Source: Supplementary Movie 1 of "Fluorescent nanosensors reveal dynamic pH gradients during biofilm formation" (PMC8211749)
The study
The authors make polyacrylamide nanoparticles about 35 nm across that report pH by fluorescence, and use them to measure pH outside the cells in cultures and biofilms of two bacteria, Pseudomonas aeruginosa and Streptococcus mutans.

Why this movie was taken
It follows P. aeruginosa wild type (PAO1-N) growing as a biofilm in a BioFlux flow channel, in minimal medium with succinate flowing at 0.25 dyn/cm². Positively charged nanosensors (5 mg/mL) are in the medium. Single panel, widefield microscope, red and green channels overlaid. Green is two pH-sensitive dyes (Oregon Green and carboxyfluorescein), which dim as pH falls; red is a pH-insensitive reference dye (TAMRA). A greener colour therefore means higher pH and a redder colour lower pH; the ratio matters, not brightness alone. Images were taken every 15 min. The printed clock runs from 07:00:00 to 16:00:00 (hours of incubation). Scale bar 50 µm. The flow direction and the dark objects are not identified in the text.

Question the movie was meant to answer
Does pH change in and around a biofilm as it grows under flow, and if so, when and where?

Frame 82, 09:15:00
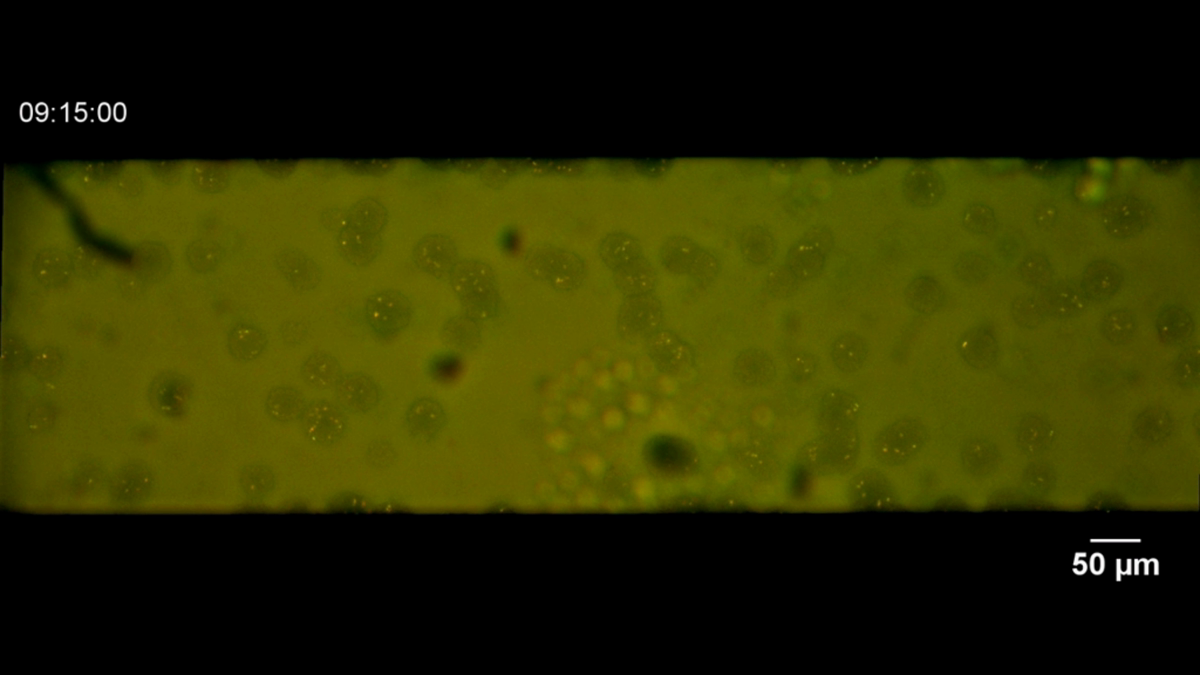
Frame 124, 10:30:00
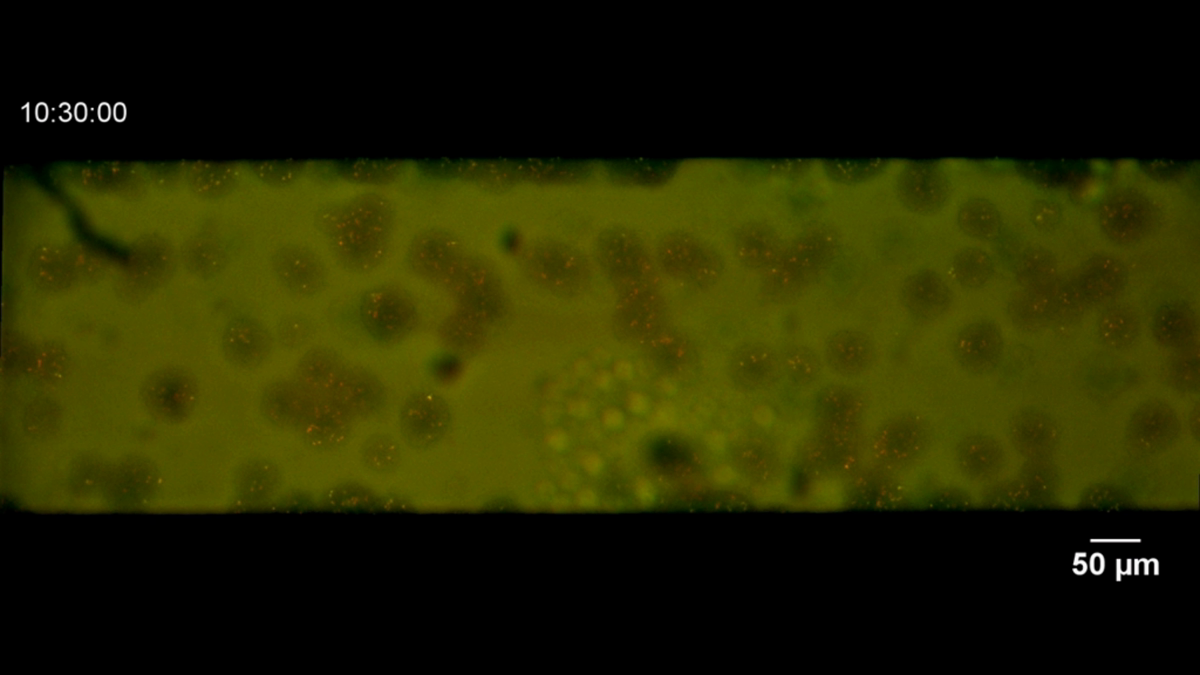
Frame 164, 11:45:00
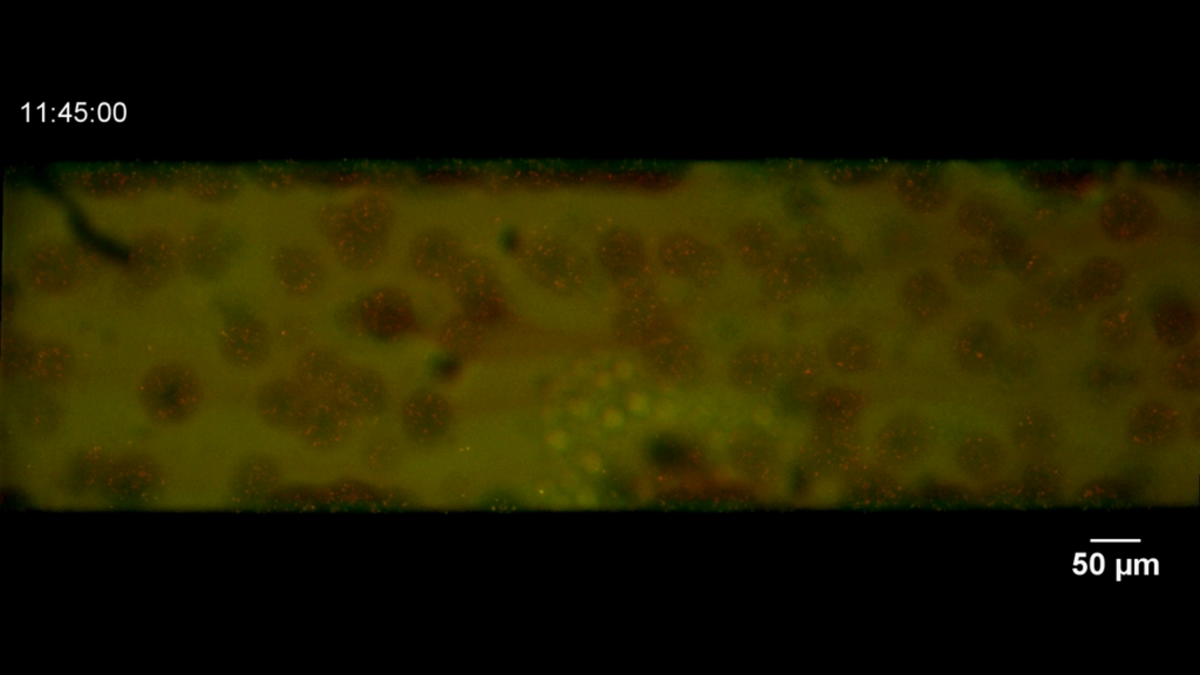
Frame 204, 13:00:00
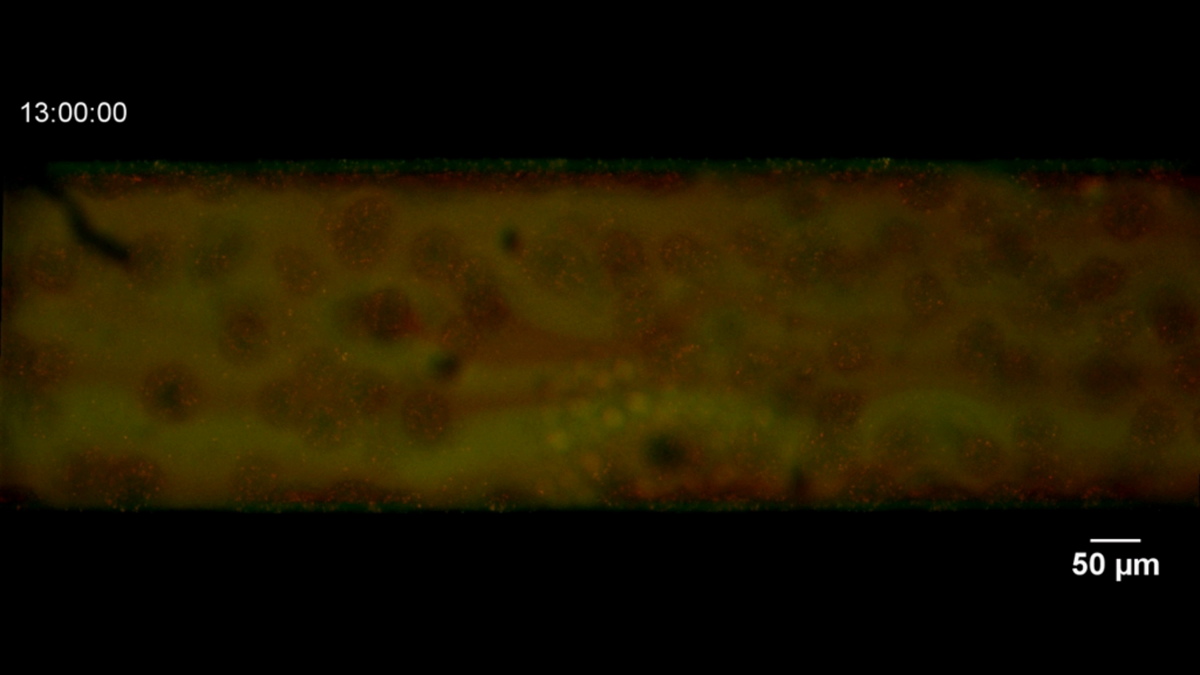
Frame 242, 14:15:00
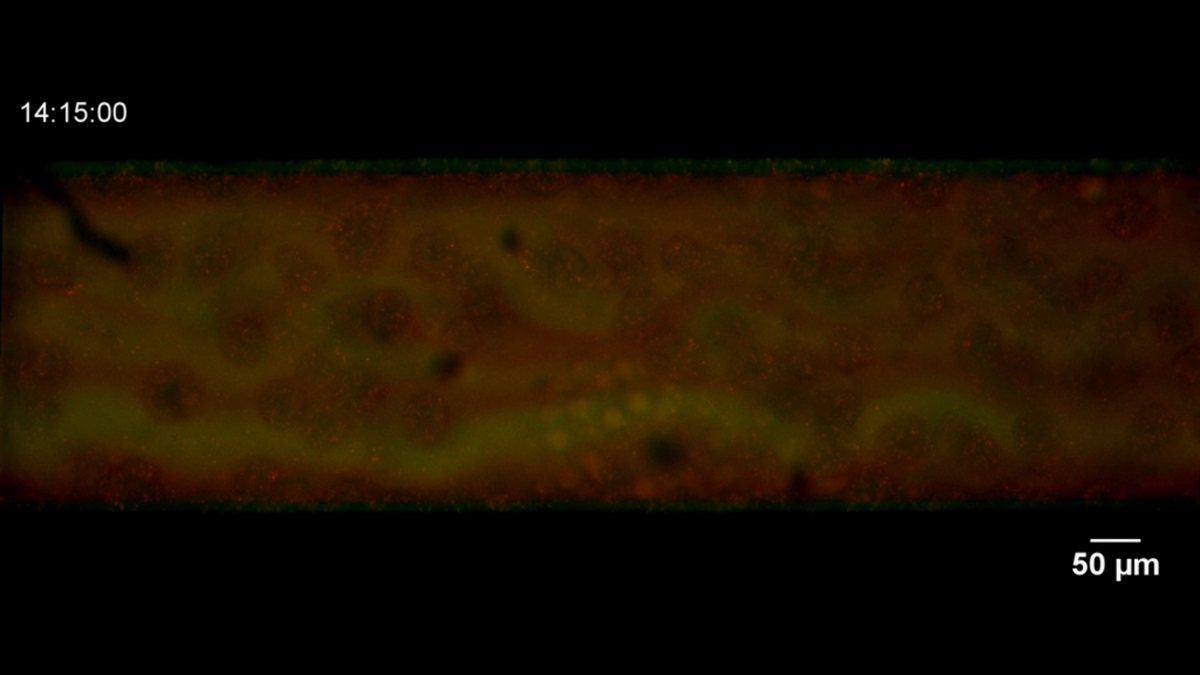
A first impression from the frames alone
Bound sensor puncta differ in ratio by location, an internal control for binding artefacts. Seen: around 11:15–12:30 puncta on open surface and over one wall mound keep strong pH-sensitive signal, while puncta inside microcolonies at the same times are clearly TAMRA-shifted. By about 13:00 more of the open-surface puncta shift too. Inference: if binding or aggregation itself altered the dyes, puncta should look alike wherever they sit, so this favours real local pH differences. It also suggests puncta could serve as fixed pH probes. Puncta age could confound this, because those on the open surface appeared later.

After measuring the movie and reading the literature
Stuck sensor specks redden by place and age
Specks of pH sensor stuck inside bacterial clumps are on average redder (apparently more acid) than equally young specks outside, but most specks also lose their green signal soon after they land, so the contrast does not prove that sticking leaves the sensor undisturbed.

The movie cannot supply the deciding tests: a pH clamp, poisoned metabolism, or watching green return in buffer. It is one channel, unreplicated. What follows separates what is seen from what is guessed.

The nanosensors collect into bright specks on and around microcolonies. The first reader saw specks in the open, near the spheres and on one wall stay yellow-green while those in colonies turned orange, and took this as an internal control against binding artefacts.

The colour difference is real. At 11:15 colony specks have a green/red slope of 0.30 against 0.40 in the open and 0.54 at the spheres, closing to 0.27-0.33 by 13:00. Age was the reader's worry. Among newly appeared specks at 11.2-12.6 h, matched in red brightness and background, open ones are greener by 0.12 [0.06,0.17]; 42 of 53 lie above the colony median. The gap survives spatial resampling over 10.4-12.6 h (+0.122 [0.061,0.186]) but appears in only 7 of 10 mixed blocks. It is not seen in newborn specks before 9:20, yet its growth with time is not statistically secure (+0.085 [-0.018,0.192]), so a constant offset between locations is not excluded. Wall specks should be dropped: their colour follows the stripe they sit in.

Age matters at least as much. At 11:30, specks at least 45 minutes old are about half as green as new ones in the same kind of place. Of 157 non-wall specks born at 9.4-11.1 h, 136 lost half their green above floor within an hour, against 8 of 36 born before 8.6 h. The old plateau near 0.2 is about what a speck with no green gives after 4:2:0 compression, so no pH can be read from it.

What drives the loss is untested. A constant bleaching dose does not fit the acceleration with clock time, similar in new and old specks, if exposure was constant. Its timing matches acidification in Fig. 4b, so falling local pH is the simplest reading, about even odds. Against it, an instant pH probe should not remember when it landed, and the paper's free-sensor calibration keeps a third of its signal at pH 3 (other instrument). Burial or lasting dye change would explain both.

The premise is also weak: binding effects may depend on clump size, matrix or time. Supplementary Fig. 2 shows washed positive sensors as a red clump beside green dots in one LB field, though beads were used.

The paper reports acid colonies by regions and maps, not speck age or bound-sensor calibration. PMC9197968 settled the same worry by restoring buffer; what is new here is only the speck-level place-and-age pattern.

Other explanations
A. Photobleaching of pinned sensors (flowing ones are replaced): about 15%. For: only pinned puncta get repeated exposures; dR also falls to about 0.8-0.9 per image later. Against: the same 15 min schedule halves 8 of 36 puncta in the first hour early and 136 of 157 later; newborn puncta also redden with clock. Constant exposure is assumed, not stated; chemistry-dependent bleaching is not excluded.

B. Binding, aggregation or compaction alters the dyes: about 25%. For: Supplementary Fig. 2 shows washed positive sensors as a red clump beside small green dots in one field of fresh LB, though TetraSpeck beads were used, so the dots are not certainly sensors; the near-zero green and the memory of age fit a lasting change. Against: loss accelerates at all ages at the same clock time. The formal test that would have excluded a constant location offset was inconclusive.

C. Codec bleed, clipping or background tint: about 5% for the colony-open gap (equal backgrounds, similar shift on injection); likely for the wall and stripe part.

D. Newly arrived clumps differ in composition (for example carry green-autofluorescent cells): about 5%, untested.

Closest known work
Nearest: PMC9197968 (opened at passages): FITC/Nile Red nanosensor in E. coli biofilm. Same worry, bleaching or sensor loss versus real pH, settled there by restoring buffer, which restored green; it notes earlier sensors often aggregate. Left as new here: following single bound specks under flow, with colour depending on both place and time since landing.
PMC8211749 (source, opened): same acid microcolonies by regional means and maps; no single-speck, age or binding control.
PMC7377396 (opened at passages): positively charged silica particles aggregate with P. fluorescens matrix; no pH ratio.
PMC3893563 (opened at passages): polyacrylamide nanosensor methods; warns of binding to free dyes, aggregation and bleaching; no biofilm.
PMC5015094 and PMC8291056 (abstract openings only): pH in S. mutans microcolonies or biofilm under flow; no bound-speck test.

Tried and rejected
- First detection script gave no output and two bootstrap scripts crashed; replaced.
- Early table included scale-bar text as bottom-wall puncta (P 0.99); discarded.
- "The location gap switches on with acidification": withdrawn, interval includes zero.
- "Fluid stays above 0.85 while puncta redden": withdrawn, true for 77 of 157 at 1 h.
- "Every speck loses green": withdrawn; 22 of 125 born at 11.2-12.6 h did not fall in an hour, partly because they were born near the floor.
- Fixed-dose bleaching alone: does not fit the clock dependence, if exposure was constant.
- Background tint as cause of the colony-open gap: rejected.
- Wall puncta as evidence: rejected.
- Late floor-subtracted retention of older puncta (after 10:30): too noisy.
- Movie 2 as a replicate: a rendering.
- Limit: tracking kept only puncta seen in at least 5 images, so short-lived ones are not represented.

